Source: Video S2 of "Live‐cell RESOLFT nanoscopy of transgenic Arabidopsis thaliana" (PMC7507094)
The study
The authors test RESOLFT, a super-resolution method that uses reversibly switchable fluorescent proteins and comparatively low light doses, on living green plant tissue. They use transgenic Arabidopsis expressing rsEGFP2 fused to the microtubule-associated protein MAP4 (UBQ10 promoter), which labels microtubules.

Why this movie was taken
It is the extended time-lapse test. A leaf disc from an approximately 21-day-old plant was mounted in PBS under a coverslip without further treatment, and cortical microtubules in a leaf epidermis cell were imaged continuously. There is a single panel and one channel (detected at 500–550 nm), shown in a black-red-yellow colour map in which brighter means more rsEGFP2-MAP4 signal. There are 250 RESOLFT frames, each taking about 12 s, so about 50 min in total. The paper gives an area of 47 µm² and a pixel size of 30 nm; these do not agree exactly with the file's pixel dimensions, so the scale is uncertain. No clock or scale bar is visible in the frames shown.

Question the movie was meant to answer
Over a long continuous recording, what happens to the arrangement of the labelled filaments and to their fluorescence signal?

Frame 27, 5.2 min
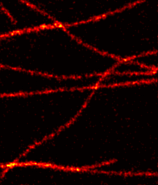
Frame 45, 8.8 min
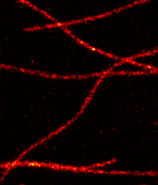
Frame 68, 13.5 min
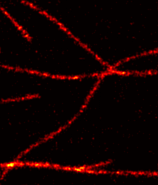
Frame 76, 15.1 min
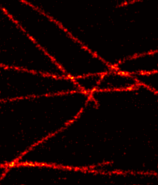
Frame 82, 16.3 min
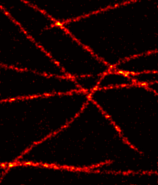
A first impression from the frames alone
Lost microtubules are replaced from the same side, often along almost the same path, after about 5-7.5 min. Seen: the descending microtubule is lost by 5.4 min and one re-enters at about 12.9 min. The lower near-horizontal one is lost by 6.2 min and re-enters at about 13 min, lost again by 28.5 min and followed by another at 34.3 min. The uppermost one is lost by 9.2 min and re-enters after 14.3 min, lost again by 26.3 min and followed by another at 32.9 min. Each replacement enters from the same side. The first three entries lie within about 0.2 µm of the old ones; the last two are offset by roughly 0.4-1 µm (rough sheet estimates). Inference: these may be the same polymers, rescued outside the field and regrowing. Shrinking near 16 µm/min and regrowing near 2 µm/min would place the turnaround about 10-14 µm away. Polymers growing along surviving bundles outside the field, or a repeatedly used nucleation site, could look the same. If so, counting losses in this patch overstates true turnover, and the array's pattern has a memory longer than any visible segment.

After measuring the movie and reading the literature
Three lost microtubules were followed by lookalikes
In one small patch of one leaf cell, three of twelve microtubules that shrank out of view were followed 5.6-7.6 minutes later by one entering at nearly the same place and angle, but this was no more than expected when the same entry events were shuffled in time, and the cause could not be seen.

The main test of the claim came out against it. In one movie of one cell, 3 of 12 microtubules that shrank out of the field were followed within ten minutes by an entry within 0.5 um and 20 degrees. Shuffling the same entries over times gives 3.07 on average (P=0.70). The test of cause, watching the ends outside the field, cannot be run.

The events themselves are real. The descending, lower and uppermost filaments vanish at frames 27, 32 and 46, and similar ones enter at 65, 66 and 74, that is 5.6-7.6 min later. Drift is under half a pixel, and Table S1 sets the scale at 40 nm/px. The descending successor enters 0.04 um from the old path and stays within about a pixel for much of its first half. The lower is 0.22 um off at entry and crosses the old path. The uppermost is 0.4-0.5 um off at entry but converges at its far end. The two later successors are displaced 0.6-1.5 um and are not retracing.

Recurrent positions and directions are hinted at: uniform entry positions give 0.93 matches (P=0.05), though P=0.28 without the time limit. Nothing ties a given successor to a given loss. One exit and entry shared a place, 27 frames apart, but ran at different angles.

One rescue is seen inside the field. A second descending filament shrank to a ~1.1 um stub at frames 55-57, kept single-filament brightness at its base, and regrew from frame 59 along the stub before diverging. The same event just outside the field could explain the descending and lower pairs, and published rates make it ordinary; that is inference. Against it, the lower pair is farther apart at the edge than at mid-field, growth here is slower than in that paper, and the apparent cell border lies only 2-3 um beyond the top-left entry, while delays imply a 13-14 um turnaround or a pause. Unrelated polymers from recurrent entry points fit nearly as well; edge nucleation is known, but in young cells.

Movie S3 shows repeated entries from one edge, but with shorter gaps of about 2.3-4.2 min and shifted positions. Movie S1 is too short.

The source paper shows turnover in Fig S3 without analysing re-entry. What remains is three lookalike successors and one clear rescue in one cell: plausible ordinary dynamics, with array memory undemonstrated.

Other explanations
(1) Recurrent entry points: nucleation sites, cell-edge sites or converging outside bundles admit unrelated polymers. ~35%. For: real pairing no better than time-shuffled entries; Movie S3's repeated shifted entries; the cell border near the top entries; the frame 192/219 case. Against: the edge nucleation in PMC3212562 is in young cells and lost at the onset of expansion, while this leaf is ~21 days old; the descending path matches to ~1 px over a long stretch.
(2) Guidance along a surviving neighbour outside the field. ~12%. For: co-aligned second polymers appear in the field (uppermost ~22-44, second descender 48-54); the paper reports co-alignment (Fig S4). Against: none is visible along the descending path inside the field in frames 28-64.
(3) Chance with few preferred directions. ~8% for the first pairs, probably the leading reading for the two offset ones. For: the shuffle; uniform positions with no time limit also give P=0.28. Against: uniform positions within 10 min give 0.93 against 3, P=0.05, though tolerances were exploratory.
(4) Artefact such as drift, focus or splicing. Under 2%: static filaments stay put and tips are seen shrinking and growing.

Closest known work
Nearest opened: PMC5443160 (targeted passages), Arabidopsis cotyledon cortical microtubules: growth, shrinkage, catastrophe and rescue rates. Same: rescue is common, so ends leaving a ~6 um field may return. Left as new: only the centreline comparison of before/after paths, for one in-field rescue and three edge pairs; I did not see such a comparison there.
PMC3212562 (opened, targeted passages): gamma-tubulin complex parts at new cell edges, 88.8% of EB1 spots moving away. Same: repeated entry from one side. Differs: young cells.
PMC4715342 (opened, targeted passages): encounter-based catastrophe; mentions CLASP stabilisation at cell edges. No re-entry seen in those passages.
PMC4203123 (not opened, search result): branching, parallel and de novo nucleation; a rival source.
PMC7280784, PMC3260198 (not opened, search results): lattice repair and GTP-like islands promote rescue in vitro; not plants.

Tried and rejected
All pairing tests (hand-read inventory, n=12, several tolerances, so no P value is firm).
Position only, 50-frame window: 5 px, 3 matches, shuffle mean 2.3 P=0.40, uniform 1.14 P=0.09; 12 px, 4, shuffle 3.15 P=0.36, uniform 2.48 P=0.19; 15 px, 5, shuffle 3.32 P=0.14, uniform 2.96 P=0.11; 25 px, 7, shuffle 4.56 P=0.07, uniform 4.53 P=0.09.
Position plus angle within 20 degrees: 12 px, 3, shuffle 3.07 P=0.70, uniform 0.93 P=0.05; 12 px with no time limit, 3, shuffle 5.8 P=0.999, uniform 1.81 P=0.28; 25 px, 5, shuffle 4.18 P=0.37, uniform 1.83 P=0.02; 45 px, 7, shuffle 5.76 P=0.29, uniform 3.12 P=0.02. Position only, no time limit: 4, shuffle 5.88 P=0.98, uniform 4.58 P=0.75. The shuffle keeps recurring sites and so tests timing, not whether sites recur.
Drift and duplicate checks clean. First trace of the second descender failed at a crossing, redone on frames 48-54. Tip calls for the third lower and third uppermost filaments were unusable. Fig S3d registers only to within several pixels of frame 250. Searches for path retracing or array memory found no direct report; limited to titles and abstracts.

